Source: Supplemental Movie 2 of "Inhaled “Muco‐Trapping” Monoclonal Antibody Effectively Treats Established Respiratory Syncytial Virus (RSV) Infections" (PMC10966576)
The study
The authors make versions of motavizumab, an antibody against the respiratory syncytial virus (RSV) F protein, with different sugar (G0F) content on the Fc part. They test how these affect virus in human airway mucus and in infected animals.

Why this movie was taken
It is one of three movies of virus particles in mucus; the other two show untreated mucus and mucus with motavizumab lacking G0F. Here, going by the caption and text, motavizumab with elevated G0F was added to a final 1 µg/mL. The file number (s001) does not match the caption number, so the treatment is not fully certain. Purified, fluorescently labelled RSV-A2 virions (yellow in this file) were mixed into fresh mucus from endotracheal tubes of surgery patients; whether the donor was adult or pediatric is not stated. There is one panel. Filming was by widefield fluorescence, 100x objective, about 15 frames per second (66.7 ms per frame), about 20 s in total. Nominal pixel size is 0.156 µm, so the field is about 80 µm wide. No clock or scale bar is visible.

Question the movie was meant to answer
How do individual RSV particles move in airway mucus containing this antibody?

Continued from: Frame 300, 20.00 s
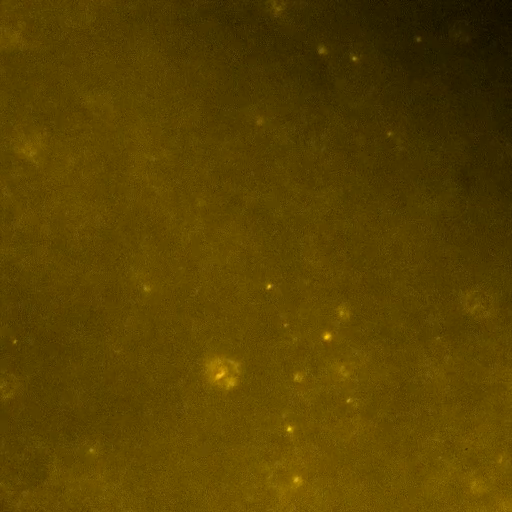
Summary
Airway mucus is a mucin gel through which RSV virions can diffuse if pores are wide enough and nothing sticks. Motavizumab grips viral F by its Fab arms; from other work, its Fc can make weak, brief contacts with mucins, so many antibodies per virion could tether it. From 0 to 20.00 s, about a dozen traceable virions stayed at their sites. Most sharp ones differed by only about 0.1-0.2 µm between first and last frames, about 0.1 µm of which was slow drift shared by the field, whereas a free 200 nm particle in water would typically have wandered about 13 µm. Their effective mobility was therefore probably at least a thousandfold lower. The isolated lower-left virion varied by about 0.3 µm, notably around 13.85 s, without escaping. Virions blurred by depth also kept their places. One exception, a very faint particle, came into view at about 5.5 s and wandered about 2.5 µm by the end. No held virion visibly escaped or merged.

In the study's other two movies, most particles wander, typically 0.8-1.0 µm in one second, against about 0.1 µm or less for the virions held here. If the mucus was comparable, multivalent Fc-mucin tethering explains this contrast better than caging or direct sticking alone. Donor antibodies or a tighter gel in this sample remain possible.

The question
In this sample, nearly all traceable RSV particles are essentially immobile. Frames at 0.00, 4.35, 12.44, 15.38 and 20.00 s show the same virions in the same arrangement, and the adjacent frames at 15.38 and 15.45 s show no fast excursion. The movie answers how these particles move fairly clearly. What causes the confinement is answered only partly: the other two movies, by their captions untreated mucus and antibody lacking G0F, show mobile virions, which fits an effect of high-G0F antibody. However, each condition is one movie, donor matching is not stated, and the treatment label here is uncertain. Very fast virions could be missed and some sharp ones might be stuck to glass, although defocused particles are held too.

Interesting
1. The faint particle left of the rounded body moves about 0.5-0.8 µm in one second, almost as far as particles in the other two movies, while its neighbours are still. It may be a virion carrying few antibodies, a smaller fragment, or debris. That it moves is fairly certain; what it is remains unknown. Labelling F and bound antibody on each particle would test this.

2. The isolated lower-left virion varies more than its sharp neighbours and dims by about a third late in the movie, while they keep their brightness. Its image also broadens, so a change in depth on a flexible anchor is more likely than bleaching, with moderate confidence. Three-dimensional tracking with a fixed-particle control would check this.

3. The 5-6 µm rounded body has an off-centre, elongated bright core that persists throughout. It could be a cell or debris carrying virions, an aggregate, or a defocused particle. That it is not a single in-focus virion is nearly certain; its identity is not. Focus stacks with DNA, membrane and leukocyte stains, plus a free-dye control, would help.

4. Many sharp virions lie in one loose chain, leaving much of the field sparse. A mucin-rich strand might collect them, or incomplete mixing or chance could; confidence is low with so few particles. Labelling MUC5AC and MUC5B and comparing virion positions with randomized ones, using inert beads as controls, would test this.

